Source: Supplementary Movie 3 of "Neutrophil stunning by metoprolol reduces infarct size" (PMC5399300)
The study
The authors ask how metoprolol, a selective β1-adrenergic receptor blocker given to heart attack patients, acts in the body, and test whether circulating neutrophils and their contacts with platelets are involved, using patient data and mouse models.

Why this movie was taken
To compare neutrophils inside inflamed vessels of living mice. Cremaster muscle vessels were inflamed with TNFα and filmed by intravital microscopy. Left panel: saline; right panel: metoprolol (single i.v. injection). Injected antibodies label Ly6G (green, neutrophils), CD62L (yellow, used by the authors to mark the uropod, the rear pole of a polarized neutrophil) and CD41 (red, platelets); brightfield is grey. The movie is edited: the last usable frame is darkened and shows a closer view with a pale line beside a cell, probably its track. Methods give 3 s between frames for tracking and imaging about 3 h or more after TNFα; no clock is visible in the frames provided. Scale bars 10 µm. Exact injection timing for this clip is not stated; probably just after TNFα.

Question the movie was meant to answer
How do neutrophils move and contact platelets inside inflamed vessels, and does this differ between saline and metoprolol?

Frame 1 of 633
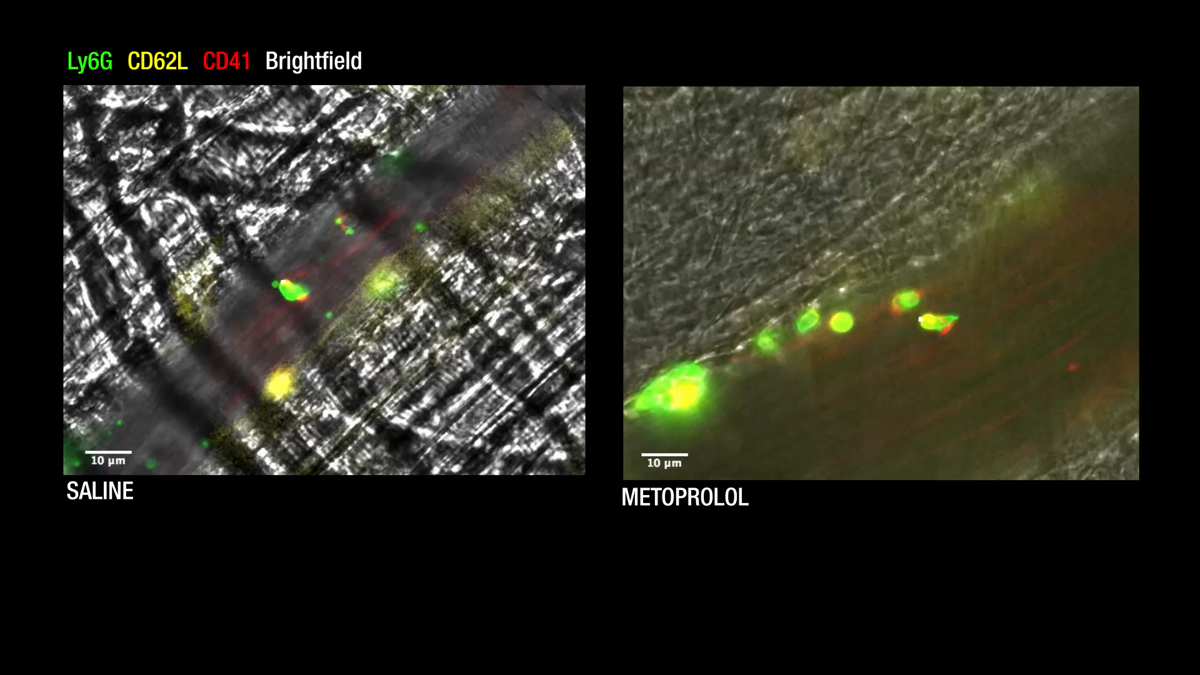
Two TNFα-inflamed cremaster vessels, probably venules, are recruiting neutrophils from flowing blood. In inflamed venules generally, TNFα makes the endothelium display selectins and integrin ligands; neutrophils roll, arrest through β2 integrins, then polarize and crawl. Actin pushes the leading edge forward while myosin contracts the rear, where CD62L and the P-selectin ligand PSGL-1 gather in the uropod. That pole projects into the lumen and can catch activated platelets through their P-selectin, a contact known to guide crawling and promote inflammation. The experiment asks whether metoprolol changes this behaviour, either by acting on the neutrophil's β1 receptor or indirectly.

Recruitment is already under way in both vessels. In saline, an elongated Ly6G-positive neutrophil carries CD62L toward one end and CD41 along its edge, so it looks polarized and in contact with platelets. In metoprolol, several rounder neutrophils line one wall, with a large bright Ly6G and CD62L mass that may be more than one cell. The cell farthest into the lumen has concentrated CD62L at one end and CD41 beside it, so polarity and platelet contact are not absent under the drug. CD41 streaks along both vessels are probably platelets carried past during exposure. One frame cannot show crawling, contact duration or a treatment effect, and the vessels differ in calibre.

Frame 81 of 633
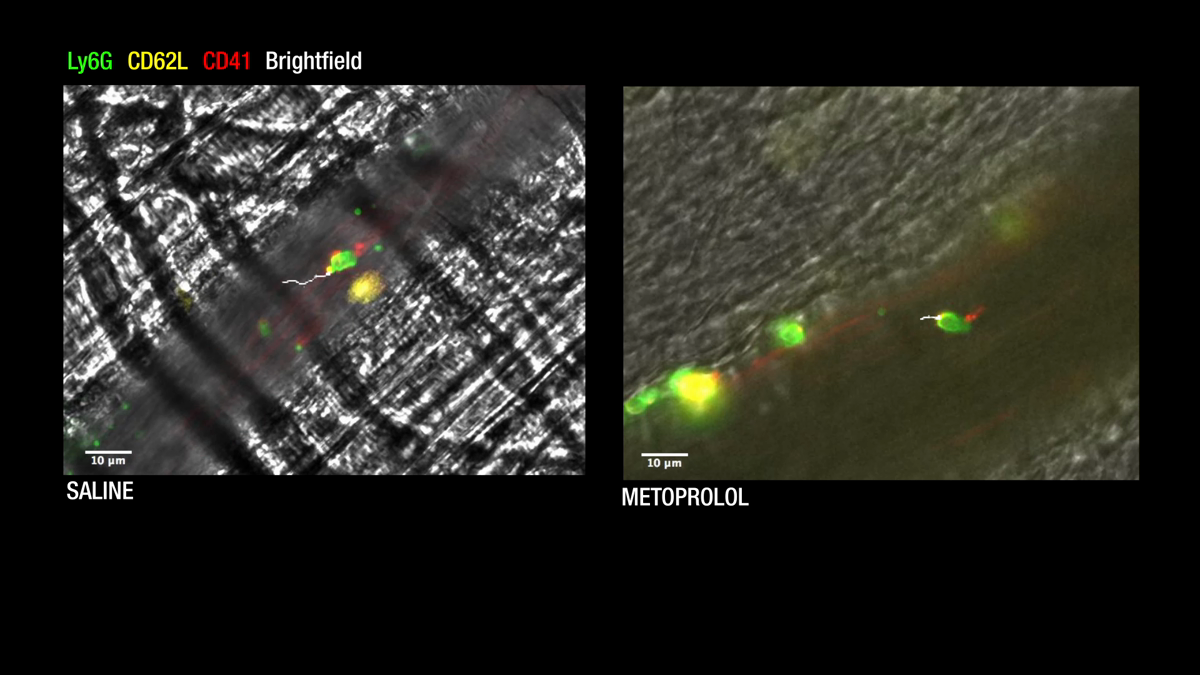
Both tracked neutrophils are crawling, but the saline cell covers far more ground. Its track is about 11 µm against roughly 4 µm under metoprolol over the same number of images. Each track ends at the CD62L-rich pole, fitting it as the rear. The saline neutrophil first advances obliquely across the vessel, then turns along its axis while staying polarized. Actin probably keeps extending its front while myosin retracts the uropod. CD41 signal recurs along its side and front, so platelet contact is not confined to the uropod. The metoprolol cell also carries CD41 at its front from the start; this is drawn out ahead of the cell, nearly lost midway and then regained, perhaps as flow pulls platelets off and new ones tether.

Other cells show earlier steps of recruitment. In saline, a CD62L-bright cell with little Ly6G, possibly a lymphocyte, travels about 28 µm along the wall in steps of a few micrometres per image, then stops and stays, which fits rolling followed by arrest. Under metoprolol, two of the four rounded neutrophils move on along the wall, probably rolling; the other two draw together and remain as one bright body, while the large mass separates into more than one cell. One crawler per vessel cannot establish a drug effect.

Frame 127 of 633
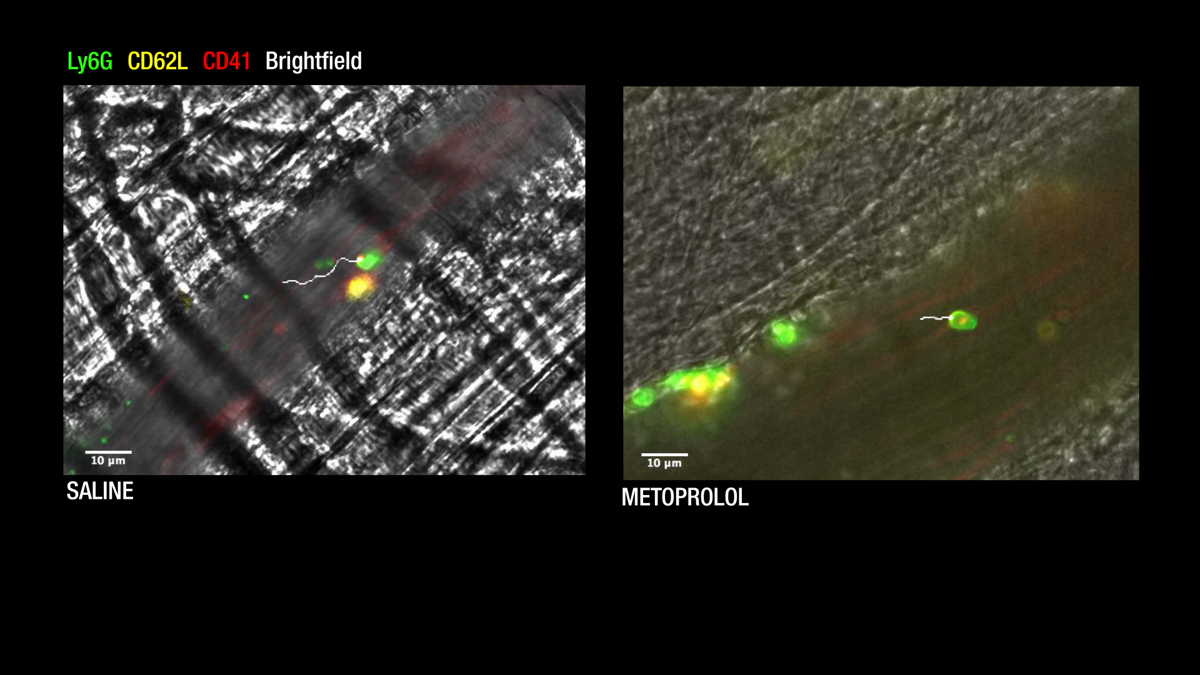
The saline neutrophil reorients while it crawls. Its CD62L-rich uropod first swings around the cell body, then follows it toward the wall where the CD62L-bright, Ly6G-poor cell remains attached, so the cell again moves obliquely to the vessel axis. The rear advances about 7 µm, against roughly 3 µm under metoprolol. Actin probably extends a new front while myosin draws the rear into line. CD41 signal marks the rear, side and front early on, then dwindles to a small spot at the uropod, so some platelet contacts are brief.

The metoprolol neutrophil's front CD41 is repeatedly remodelled: a streamer shrinks to a spot, a larger cluster builds and then breaks into scattered spots, and in the final image only one spot lies over the middle of the cell. Platelets are probably captured and lost in turn, and the last one may sit on the surface facing the viewer. The cell stays compact and its rear rim still carries more CD62L than its front, so polarity has not clearly weakened. The neutrophil beside the wall barely moves, consistent with firm arrest, while its clustered neighbours spread along the endothelium. Slower crawling persists under the drug, but still in one cell.

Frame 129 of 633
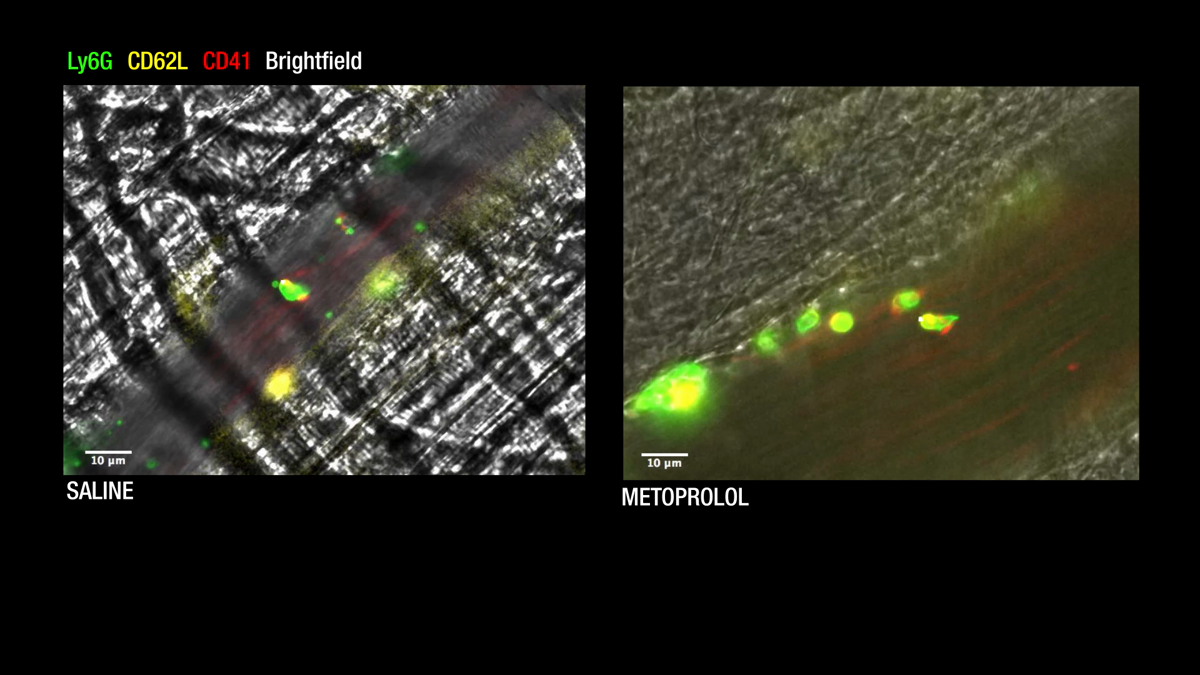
The neutrophils have not jumped backward. Both vessels return at once to the arrangement seen at the start and the tracks reset, so the clip is almost certainly replaying, and this interval adds no new migration or recruitment.

The return does let the start and end of the crawl be compared directly. The saline neutrophil's rear travelled about 18 µm net, against roughly 7 µm under metoprolol, and the saline cell kept its CD62L-rich uropod. The metoprolol neutrophil began elongated, with CD62L filling its rear and CD41 along its front and side; it ended more compact, with CD62L reduced to a rim that is still strongest at the rear and CD41 as a spot over its middle. It could therefore polarize and touch platelets from start to end, although its shape and the amount of CD62L in view changed. The row of rounded Ly6G-positive cells along the wall is the same early group, two of which moved on, not a fresh wave. A replay is not an independent repeat, so the comparison still rests on one tracked cell per vessel.

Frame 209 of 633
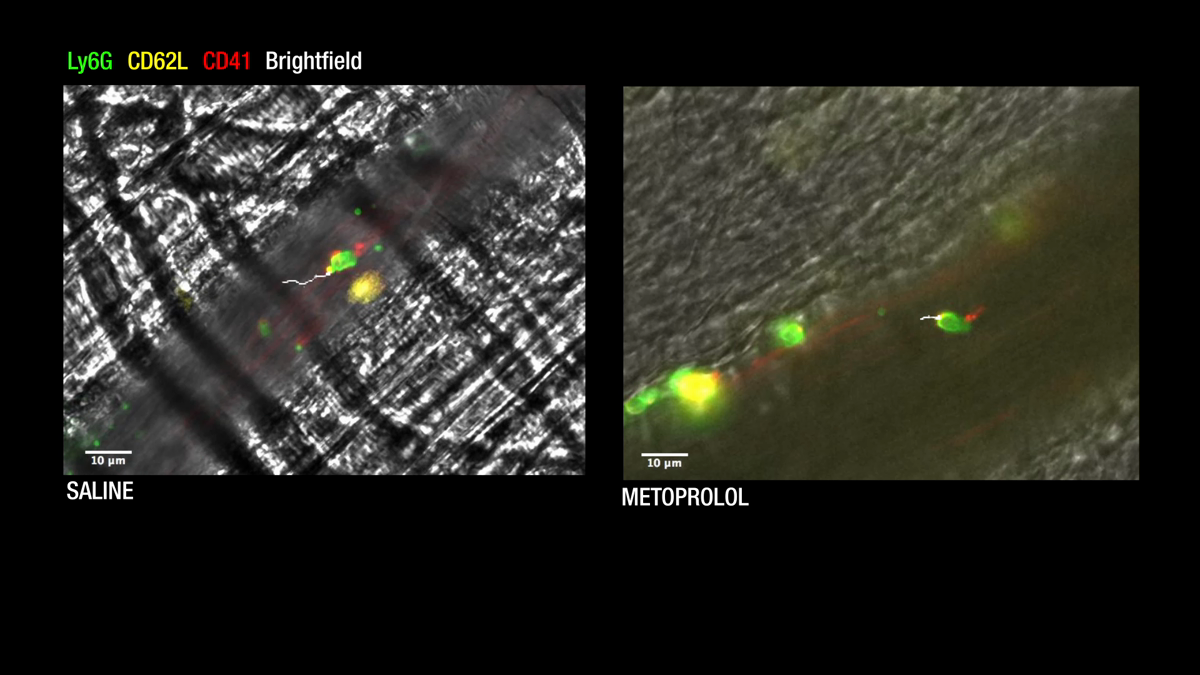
The neutrophils repeat the same crawl as in the opening segment, in both vessels and with matching track lengths, which confirms the replay and adds no new cells to the comparison. It does show how the saline crawl unfolds. The cell turns gradually as it advances: its rear gains about 8 µm while the body is still oblique to the vessel. The rear then nearly stalls while the front pushes out along the vessel and the cell lengthens from about 5.5 to 8 µm, after which the rear catches up by another 2–3 µm. Actin extension thus appears to set the new direction before myosin-driven retraction follows it.

Under metoprolol, the neutrophil's CD62L shrinks early from a large rear patch to a smaller rear signal, while CD41 at its front is nearly lost midway and then returns. The remaining CD62L stays at the rear, so the cell keeps its polarity. L-selectin can be shed from activated neutrophils, but rotation or focus could also explain the smaller patch.

Small Ly6G-positive particles near the saline cell drift the same way, slowly and with pauses, far too slowly for free flow. They may be neutrophil fragments held to endothelium, or antibody aggregates.

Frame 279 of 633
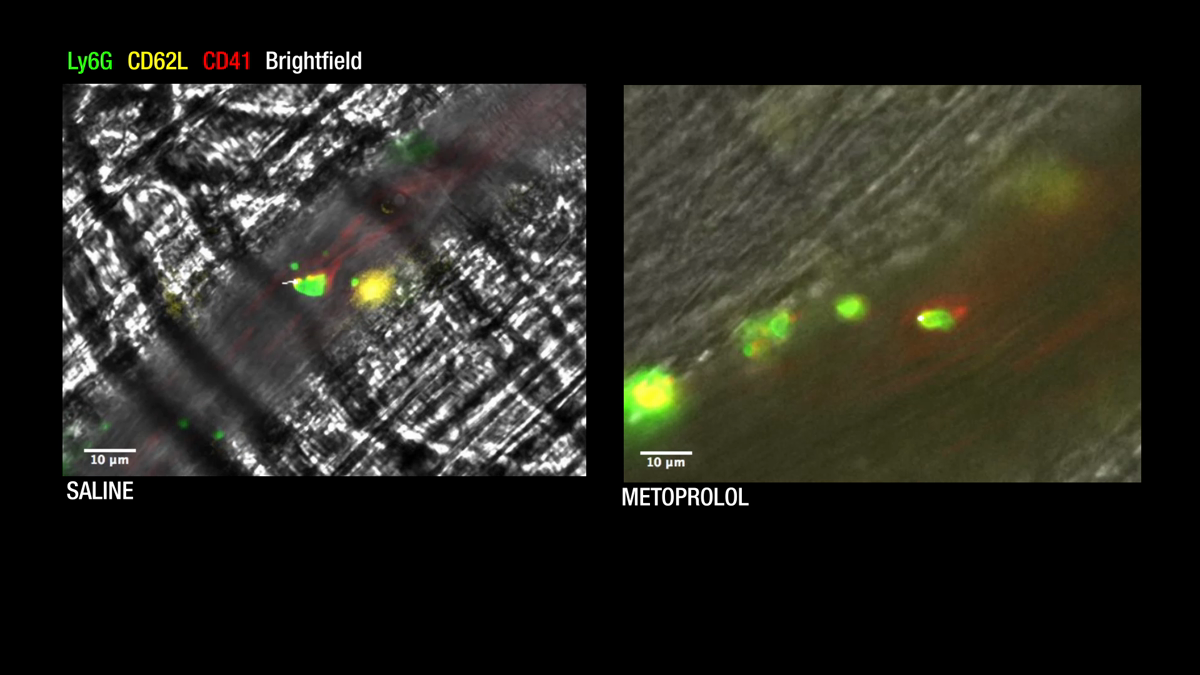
The neutrophils finish the crawl already described, then the clip restarts and the tracks reset. This is a third playback, so it adds no new cells or recruitment, and the slight outward shift at the end is the view enlarging, not migration. The metoprolol vessel restarts from its first image, but the saline vessel re-enters a few images later, with its CD62L-bright cell already well along the wall. From here the saline cell is therefore shown at a later moment than the metoprolol cell.

The restarted opening does show how differently neighbouring cells hold to the endothelium under metoprolol. One rounded Ly6G-positive cell near the tracked neutrophil quickly moves ahead downstream, while the cell behind it advances only about 4–5 µm. Both are probably rolling, the faster one on shorter-lived selectin bonds. CD62L fades in the slower cell, which could reflect rotation or focus as easily as shedding.

The saline neutrophil's track is already about 3 µm long while the metoprolol cell has barely advanced, but part of that lead is the saline panel's head start. The metoprolol cell is polarized, with CD62L at its rear and CD41 at its front, so slow movement here does not require absent polarity or platelet contact.

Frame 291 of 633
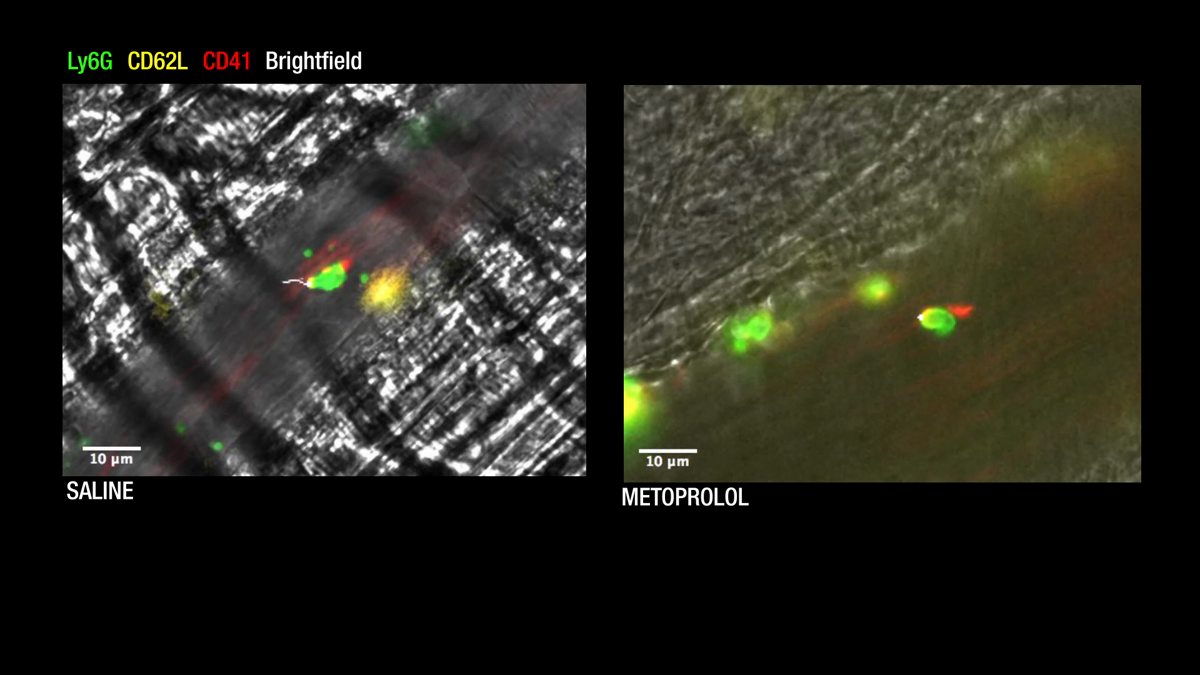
The saline neutrophil keeps crawling while the metoprolol cell mostly holds its place. The view is still enlarging, but the saline track lengthens from about 3 to 5 µm, and its cell tilts its front along the vessel with the CD62L-rich uropod trailing. CD41 gathers along its front and side, probably platelets held there at least briefly. The metoprolol neutrophil's rear scarcely advances, yet it keeps CD41 at its front throughout, fitting platelets tethered to the cell and drawn out by flow.

CD62L at that cell's rear dims to a spot, then returns as a rim. The rounded neighbour behind it also regains CD62L, so rotation or focus now explains those losses better than shedding. This neighbour advances about 7 µm downstream, speeding up as it goes, as expected if it rolls and turns on bonds that form and break. The cluster and bright mass behind it stay put, probably firmly arrested. This remains a replay of the same cells.

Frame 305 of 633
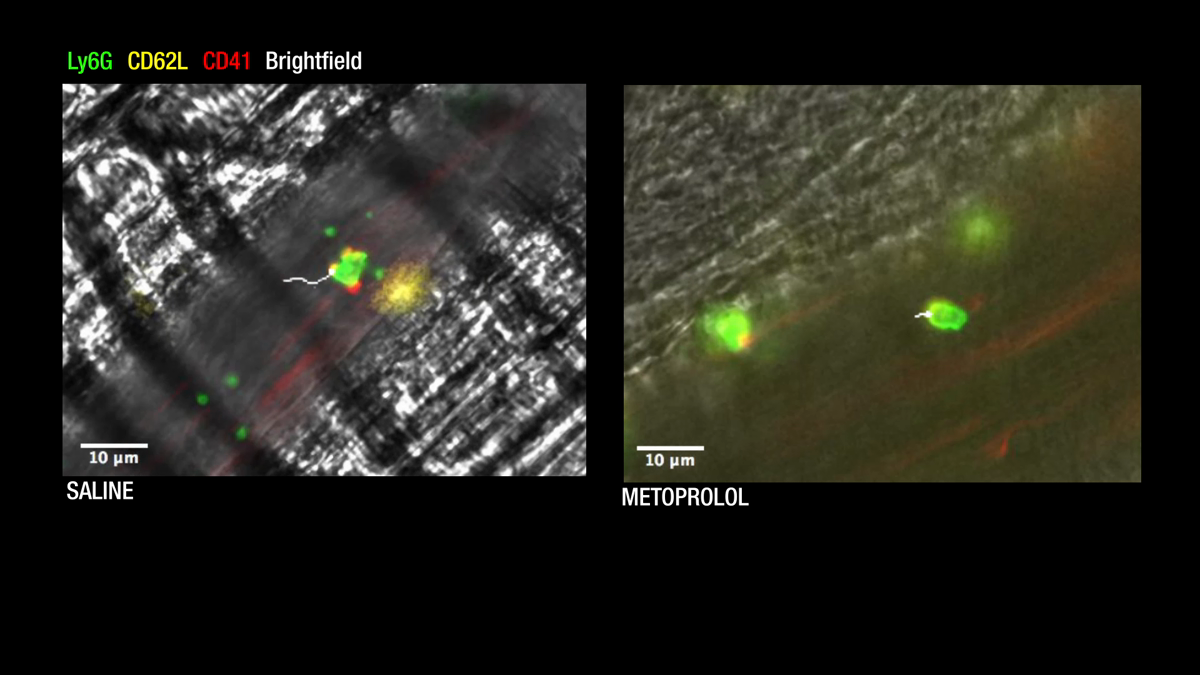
The saline neutrophil keeps crawling while its platelet contacts come and go. Its track lengthens from about 5 to 7 µm as the cell shortens and turns its front more along the vessel, with a CD62L-rich spot still trailing. Actin is probably building a front in the new direction. CD41 first wraps much of the cell, then nearly disappears, and finally reappears as spots on both flanks.

The metoprolol neutrophil creeps forward about 1 µm. Its CD41-rich front extension is soon lost, probably because platelets detach, so contact there is intermittent. A separate CD41 spot appears nearby in one image, round rather than drawn into a streak, so that platelet was moving slowly when caught.

The rounded neighbour travels nearly 20 µm in near-equal steps of about 3.7 µm per image and overtakes the tracked cell, as a rolling cell would. If images were 3 s apart this is about 1.2 µm/s, close to slow neutrophil rolling on E-selectin with ICAM-1 in flow chambers (1.55 µm/s, PMC5098908). Its fading CD62L accompanies defocus. The wall cluster barely moves, supporting firm adhesion. This is still the replay.

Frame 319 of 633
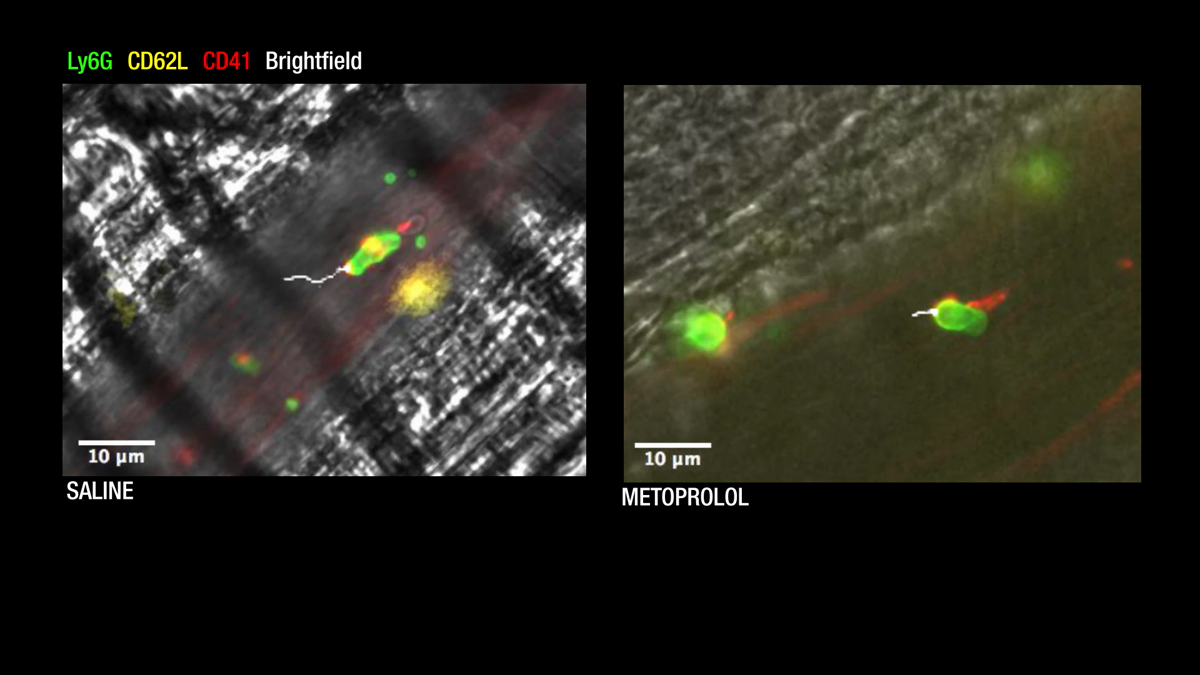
The saline neutrophil is advancing by front extension while its rear lags. Its front pushes about 3–4 µm along the vessel as its rear moves only about 1 µm, changing it from compact to elongated. Actin probably drives the protrusion before myosin can pull the rear after it. Its main CD62L patch shifts to mid-body, leaving a smaller signal at the rear, so my claim that the CD62L-rich pole trails throughout was too strong; the uropod may project toward the viewer here. CD41 passes from the flanks to a spot just beyond the front, suggesting changing platelet contacts.

The metoprolol neutrophil's rear also advances about 1 µm and its body lengthens, so the rears show little speed difference here. CD41 returns as a growing streamer at its front, probably newly captured platelets drawn out by flow. Its rounded neighbour travels another 10 µm or so but slows from over 3 to about 1–2 µm per image, as if its bonds are lasting longer, while the bright wall cell stays firmly held with CD41 at its edge.

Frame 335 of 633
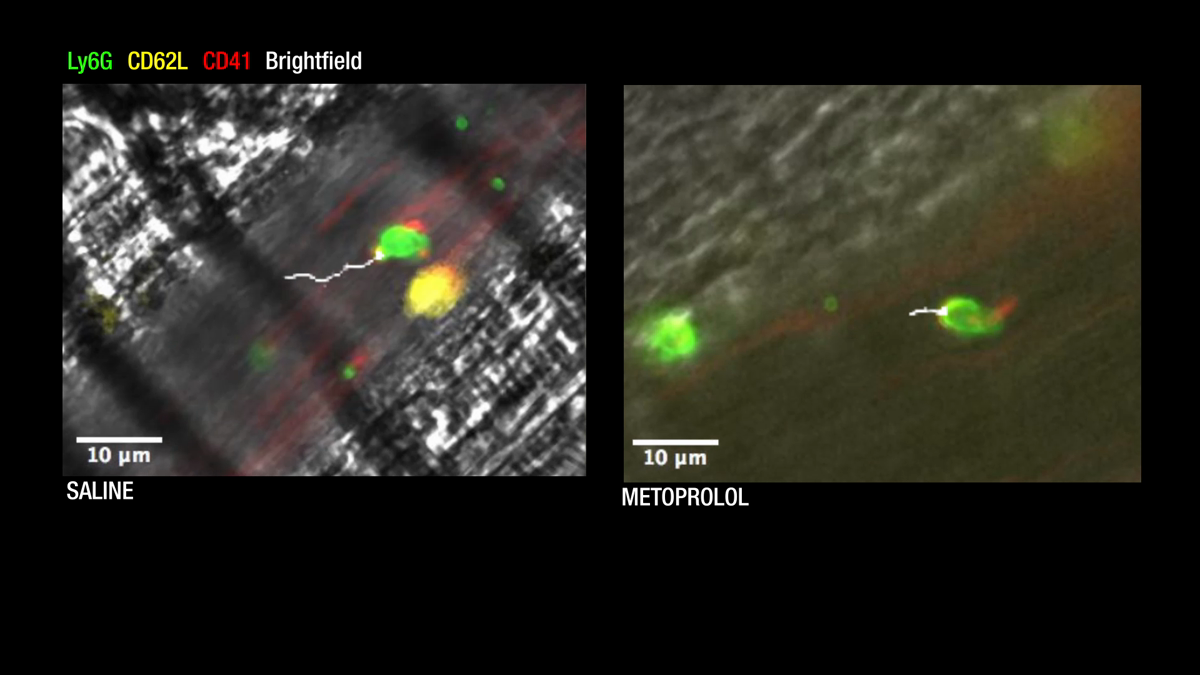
The saline neutrophil now completes the other half of its crawling step: its rear catches up with the front it extended before. The rear advances about 3–4 µm while the front gains only about 1 µm, so the elongated cell becomes compact. This order, front first and then rear, fits myosin-driven retraction once rear adhesions release. CD62L condenses from a broad patch over the body and rear into a small spot at the uropod, as if membrane is gathered there, although rotation could contribute. CD41 moves among the front and flanks, so platelet contacts keep changing as the cell shortens.

The metoprolol neutrophil shows no such contraction: both ends advance only about 1 µm, while a CD62L rim marks its rear and a CD41 streamer stays at its front, briefly forked. Its polarity and platelet contact thus persist with little net movement. The rolling neighbour slows to about 3 µm, and the bright wall cell stays put as its CD41 edge signal fades. This is still the replay.

